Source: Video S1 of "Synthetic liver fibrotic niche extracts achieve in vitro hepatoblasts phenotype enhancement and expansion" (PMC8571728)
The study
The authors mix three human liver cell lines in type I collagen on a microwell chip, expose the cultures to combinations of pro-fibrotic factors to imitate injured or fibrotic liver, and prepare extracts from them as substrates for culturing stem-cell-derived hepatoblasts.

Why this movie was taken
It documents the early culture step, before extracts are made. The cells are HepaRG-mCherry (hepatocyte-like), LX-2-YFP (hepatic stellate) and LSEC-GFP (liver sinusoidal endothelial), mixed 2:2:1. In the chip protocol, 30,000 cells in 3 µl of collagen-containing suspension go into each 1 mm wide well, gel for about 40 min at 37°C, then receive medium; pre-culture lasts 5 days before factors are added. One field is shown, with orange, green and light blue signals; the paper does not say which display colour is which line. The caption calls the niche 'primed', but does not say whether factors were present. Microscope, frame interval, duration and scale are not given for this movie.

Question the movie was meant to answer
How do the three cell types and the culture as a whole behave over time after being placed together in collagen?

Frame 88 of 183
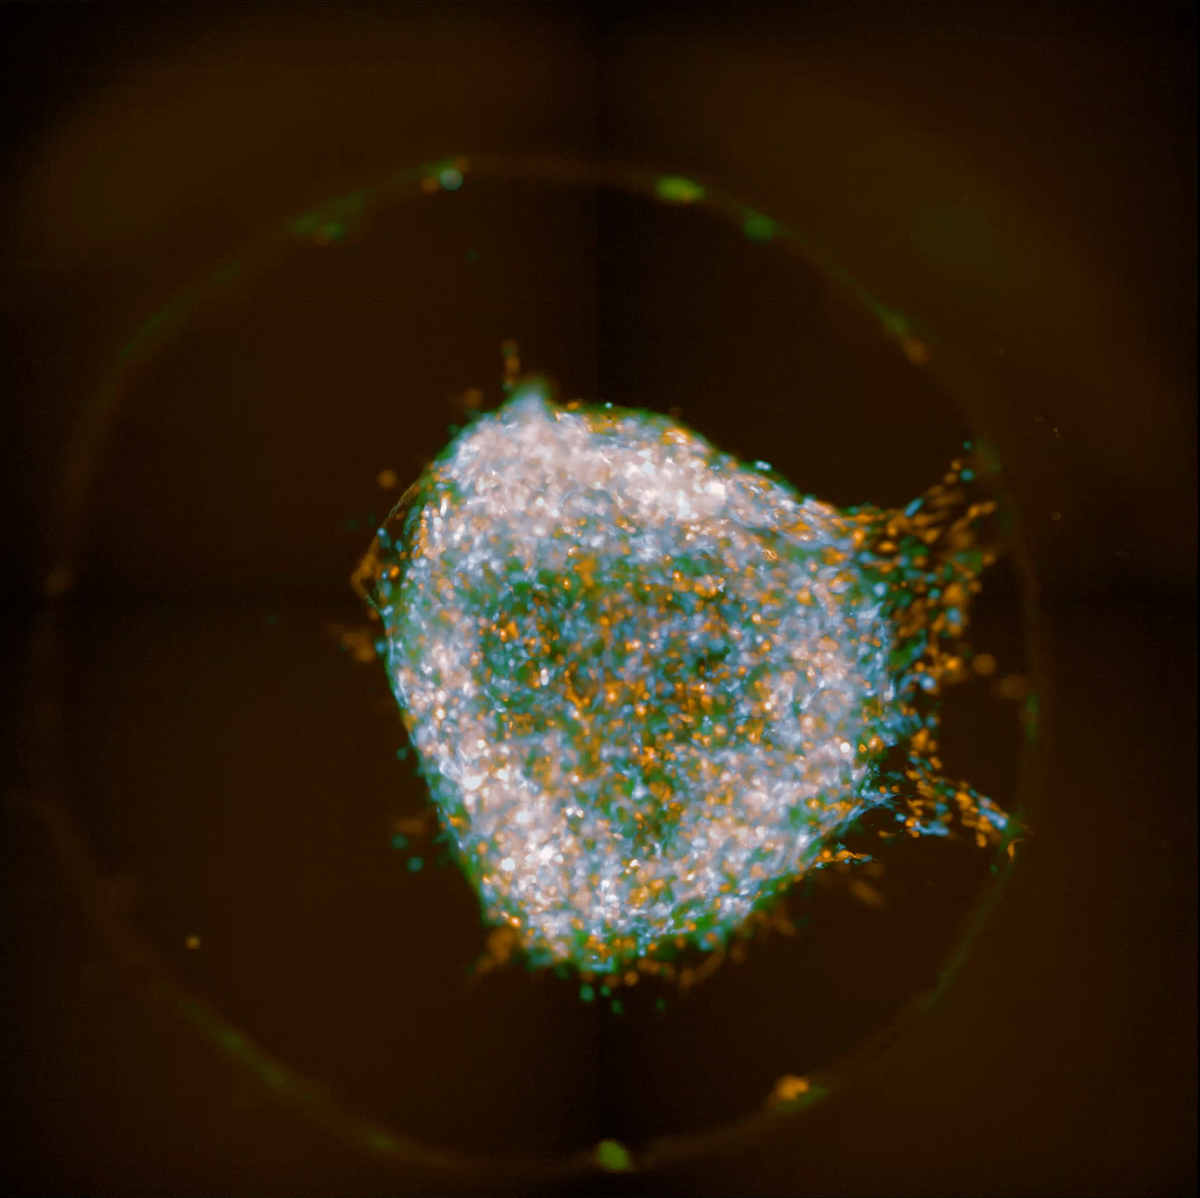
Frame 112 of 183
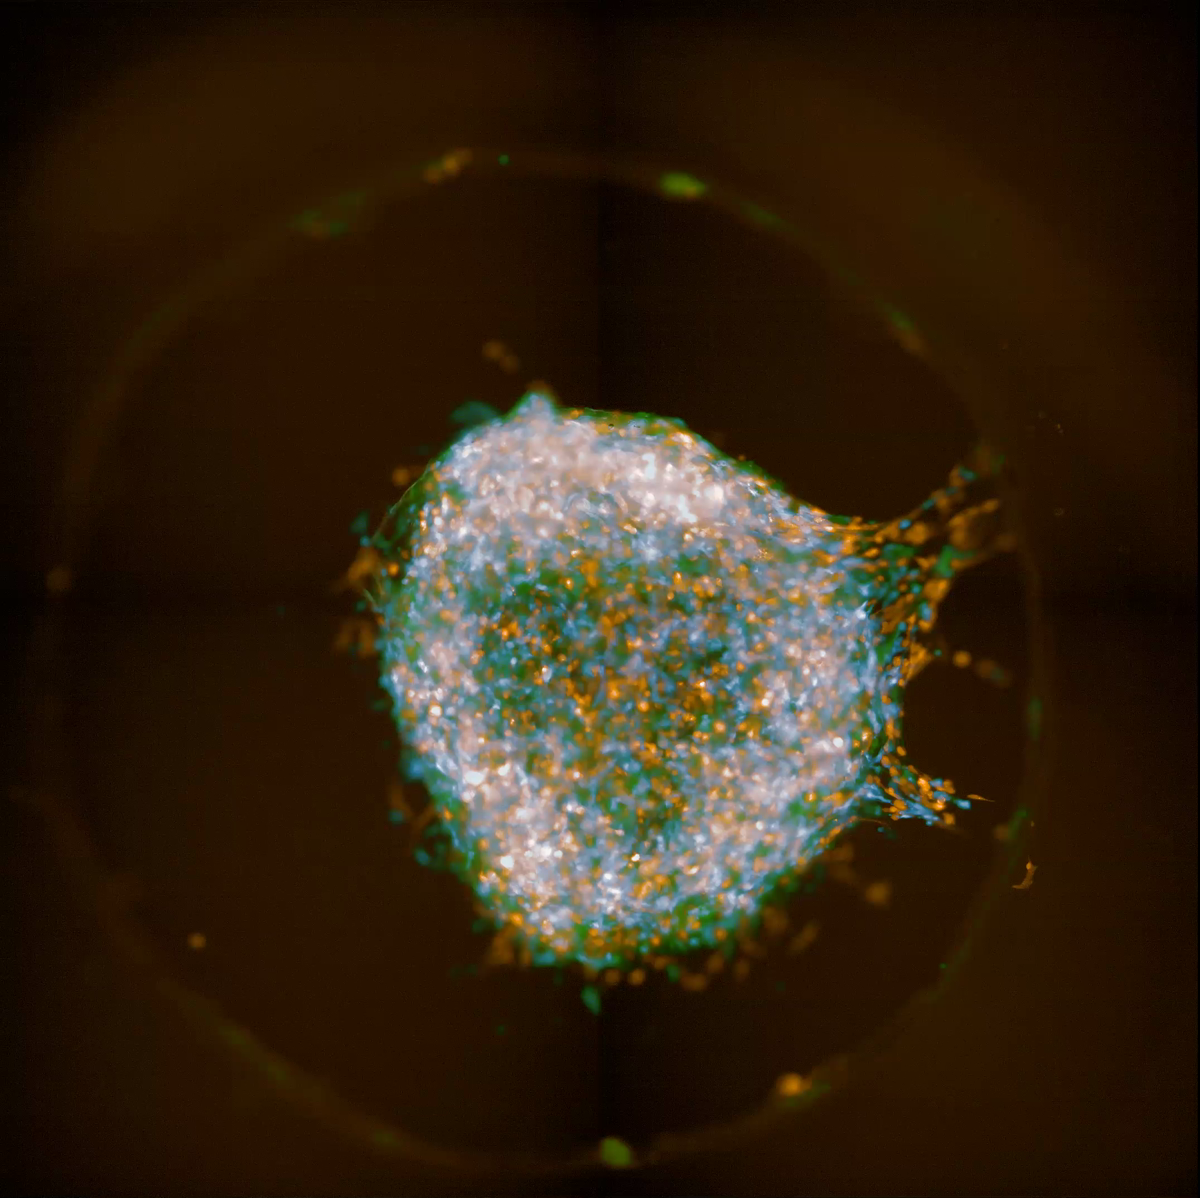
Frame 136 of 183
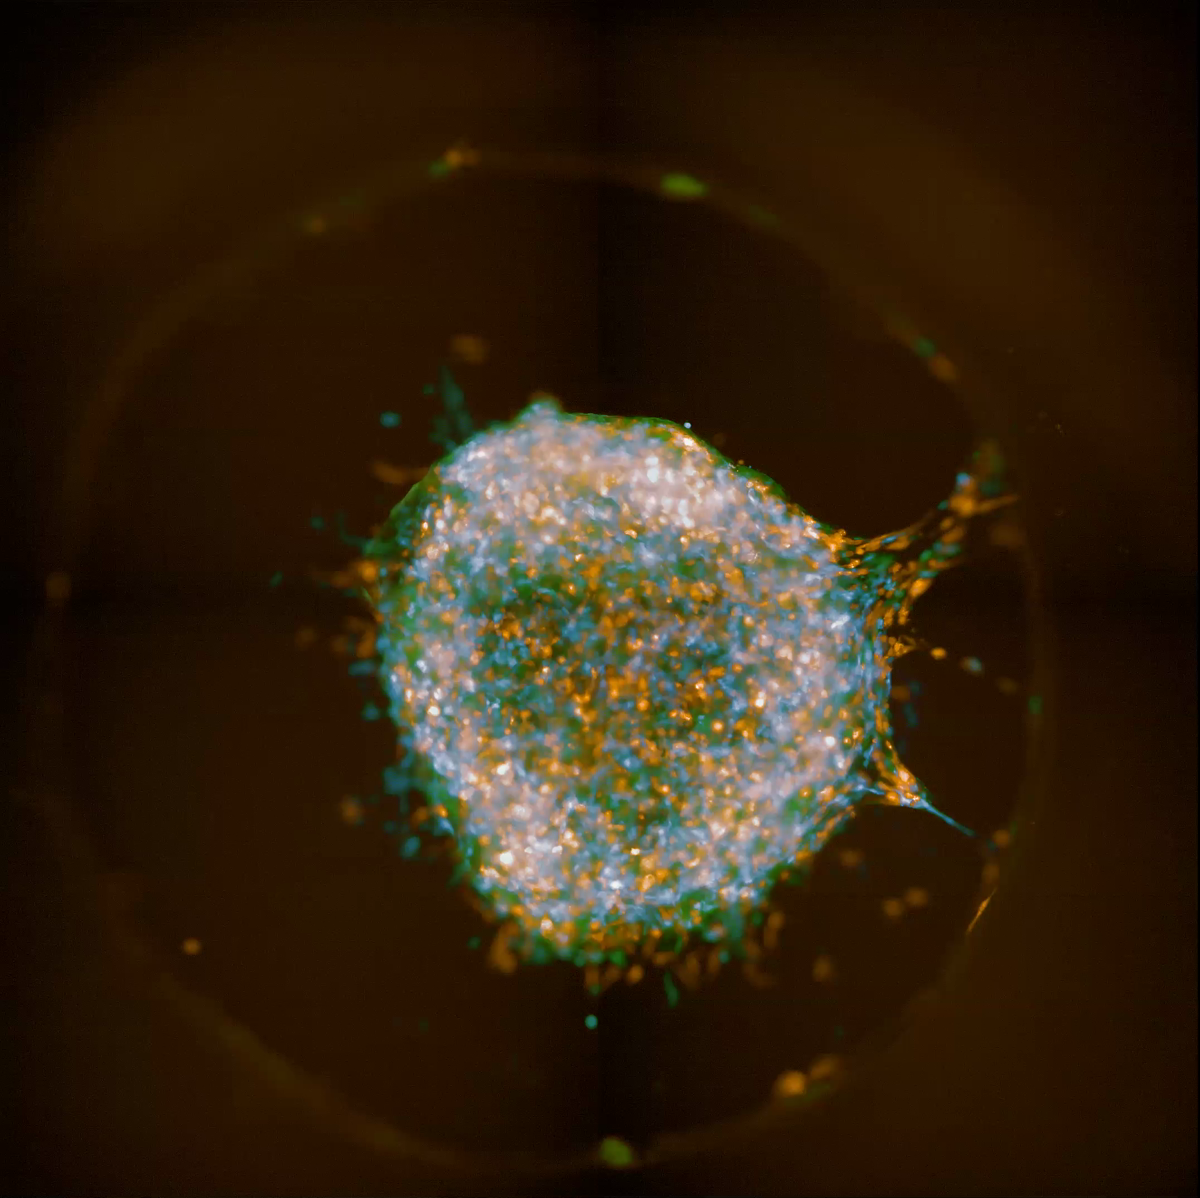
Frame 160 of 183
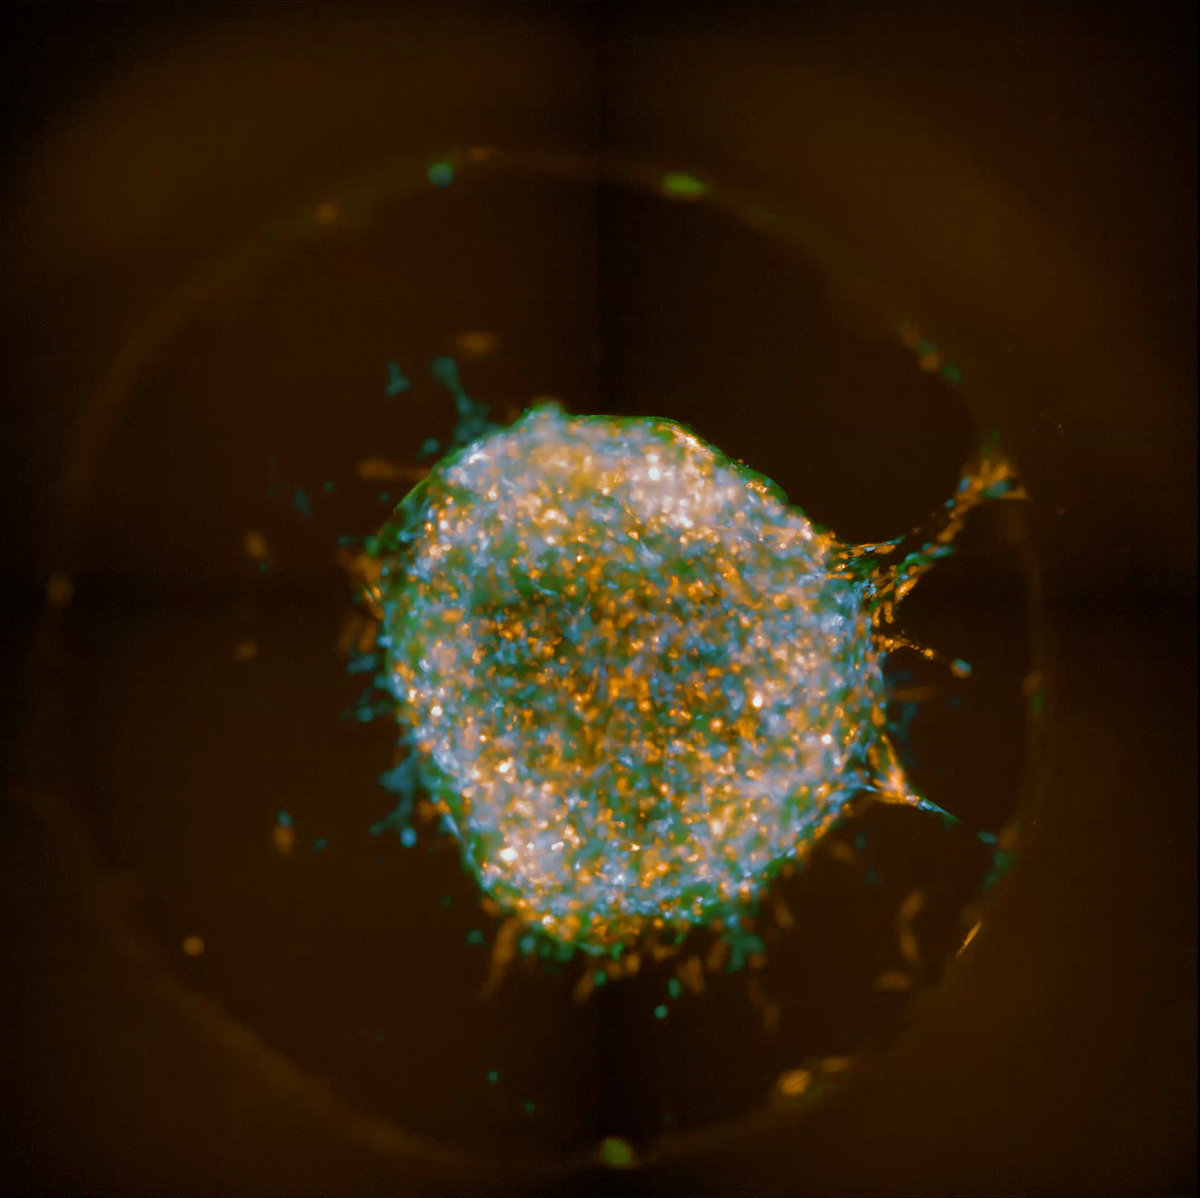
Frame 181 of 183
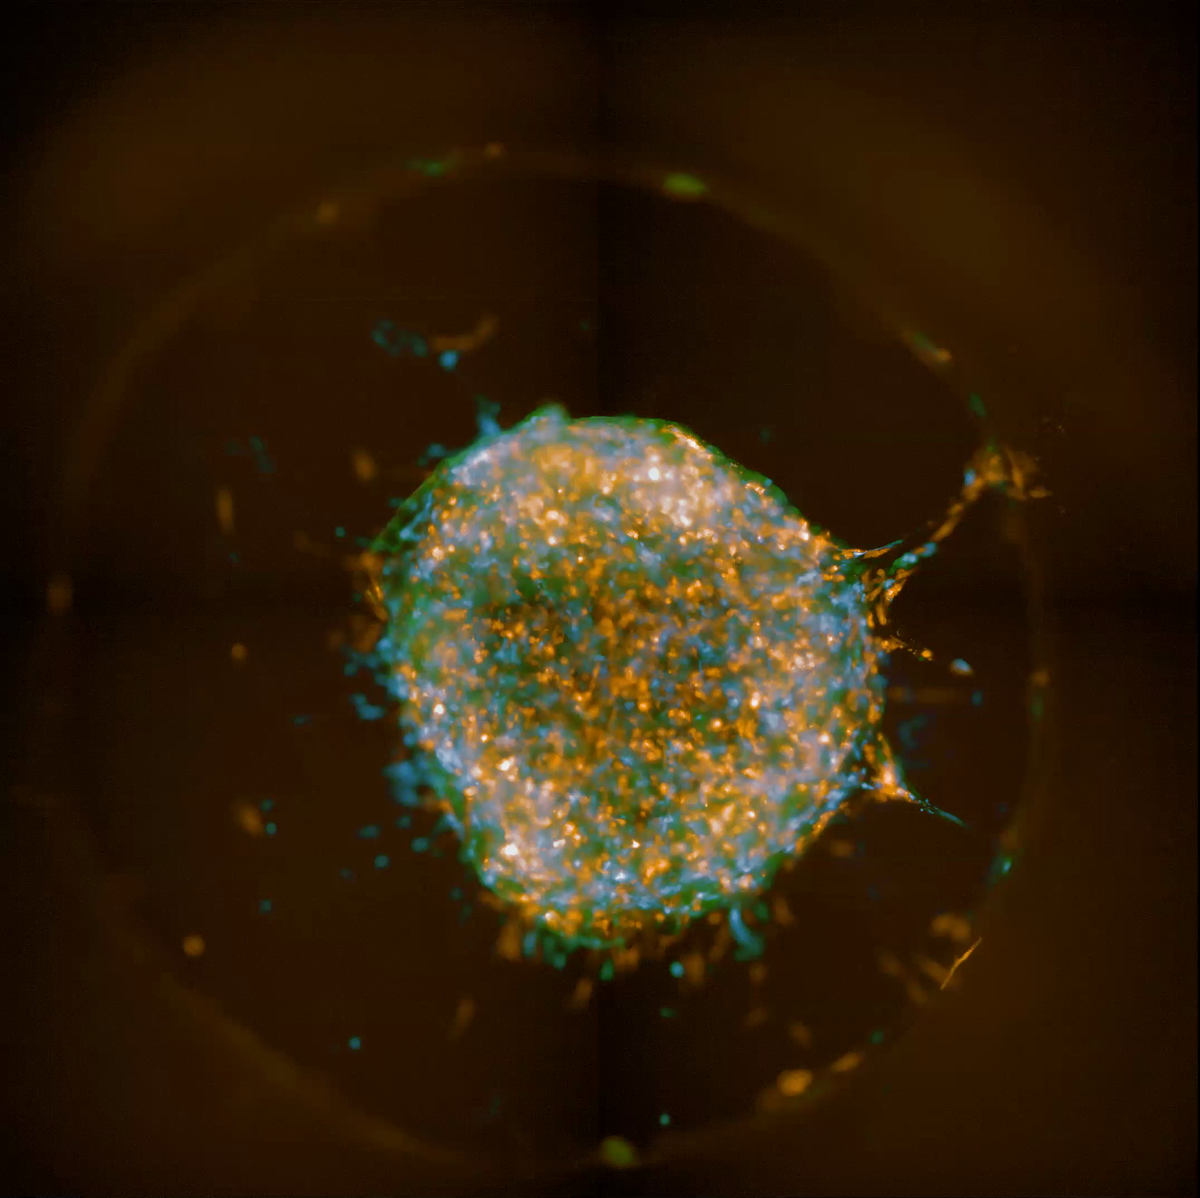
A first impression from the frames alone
One label forms a smooth thin sheet over the free surface, like a self-made capsule or lining. Seen: a continuous thin layer dominated by one label fills the pocket behind the outlying strand, and a similar thin band runs along the smooth upper edge, while the interior stays mixed. Known: endothelial and myofibroblast-like cells can flatten on free surfaces of tissues and gels. Inference: surface-specific sorting or spreading, possibly endothelial, though the label is unassigned. The notes stress absence of sorting; this may be a limited sorting only at the surface.

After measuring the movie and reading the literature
Green endothelial-labelled rim forms along one edge
In one movie of a collagen droplet with three human liver cell lines shrinking into a ball, a thin green rim, which the authors' colour key assigns to endothelial cells, becomes nearly continuous along the upper edge but not around the rest, so it is a partial edge band rather than a capsule.

When cells contract a collagen drop they make a new free surface, and it matters which cell type occupies it. The first reader saw one label forming a smooth sheet over the upper edge and in a pocket on the right. I find a band at the upper edge in one well, not the pocket. That it is a sheet over the surface could not be tested: there is no depth, no single-channel image, no second well, and cells could not be tracked.

Along the upper contour a green band is visible at high zoom, scalloped into cell-sized pieces and in places bounded by a crisp line. Upper arcs that are at least half green go from 7 of 13 (frame 65) to 13 of 13 (frame 177); on the rest of the edge they go from 8 to 4 of 23. A stricter, green-dominant band covers 72% of the upper edge at the end and 23% elsewhere. Brightness-matched green share rises from 0.50 to 0.70 there while it falls in the interior and on the rest of the edge. Green amount also rises in 4 of 4 upper sectors. The trend survives 27 measurement settings and imposed channel shifts. It begins patchily before frame 89. In the pocket green stays at 0.10-0.12 and orange dominates.

The label is not unassigned. Fig S1A shows this same field with a key: green is LSEC-GFP. That supports the endothelial guess, subject to uncontrolled GFP/YFP bleed-through.

Several results cut the other way. At frame 65 all edges were similarly green and less green than dim interior, so part of the rim is simply where other labels thin out. Bright interior colours cannot be unmixed. Orange share at the upper rim falls from 0.38 to 0.18, although in the 30 and 60 degree sectors orange amount does not fall. Green could not be registered directly. The paper's confocal views of larger niches show scattered green cells and no continuous green rim. Local gain of LSECs on the smooth edge is about 50% likely; its cause is untested.

The paper uses the movie only to show contraction. The other movie I opened shows different organoids. The nearest paper opened, PMC10647544, already reports LSECs and LX-2 at the periphery of liver organoids; endothelial cells at spheroid edges and fibroblasts on contracting collagen surfaces are also known. What remains new is a one-well, one-sided time course. Sections with CD31 or LYVE1 would settle it.

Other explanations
1. Edge unmasking (about 30%): green is everywhere but visible only where orange and blue are thin. FOR: at f65 every edge has some green, about the dispersed share, and dim interior is greener (0.56); the band is only about 4 px wide. AGAINST: at matched brightness the upper rim rises while interior and other edges fall. Probably explains the early haze.
2. Loss of the other labels (about 10%): FOR: upper-rim orange share falls 0.38 to 0.18 with blue near 0.12, and log-corrected orange falls in sectors 90 and 120 (82 to 66; 83 to 28). AGAINST: orange does not fall in sectors 30 and 60 (164 to 165; 155 to 202), and green amount itself rises in 4/4 sectors. On the other edges, outgrowing orange and light-blue cells may explain the fall.
3. Channel misregistration (about 5%): orange and blue align within 1 px; green could not be registered because it is anticorrelated with blue, so this is not fully excluded. Imposed shifts up to 4 px keep the rise.
4. Autofluorescence at the gel interface (about 5%): the well wall glows dim green, but the band is scalloped and grows.
5. Full capsule or lining of the pocket: contradicted by 4/23 green arcs on the rest of the edge and by 0.10-0.12 green in the pocket.

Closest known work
Nearest: PMC10647544 (opened by keyword): Huh-7, primary LSEC, LX-2 and THP-1 macrophage organoids; LX-2 mostly on the outer periphery, CD31+ LSECs mainly in hepatocyte-rich areas but 'similar to LX-2 cells, were also observed on the periphery'. Same: LSECs at the edge of a condensed liver body with LX-2. Differs: stained sections, Matrigel. Left as new: only the time course and the one-sidedness, in one well.
PMC6315484 (opened): in MSC and endothelial spheroids, endothelial cells at 20-35% 'tended to accumulate on the spheroid periphery'; time-lapse at 50:50. Differs: no liver cells, no collagen gel.
PMC5001707 (opened): fibroblasts accumulate at the surface of contracting collagen microtissues, requiring fibronectin, more on top than bottom. Differs: fibroblasts only.
PMC13533262 (opened): HepaRG, HUVEC and MSC spheroids; HUVECs segregate at some ratios. Published later.
PMC4030890 (opened), opposite case: CD31 and other non-parenchymal cells only sporadic in rat hepatocyte spheroids.
PMC8630579 (not opened; listing only): HepLPC and HUVEC spheroids.

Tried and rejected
Log ('screen') correction of display mixing did not straighten the colour hull, and green still went negative in bright areas, so interior enrichment ratios were discarded. Direct registration of green against blue was uninformative because of anticorrelation; well-wall landmarks were too faint in blue; a first registration attempt crashed. Shares without brightness matching were confounded by dim edges. Absolute scale is uncertain: the Fig S1A bar implies about 2 um/px (my reading), a 1 mm well about 1 um/px, so widths are in pixels. Exact times were not assigned to frames. Endmember colours were hand-picked.

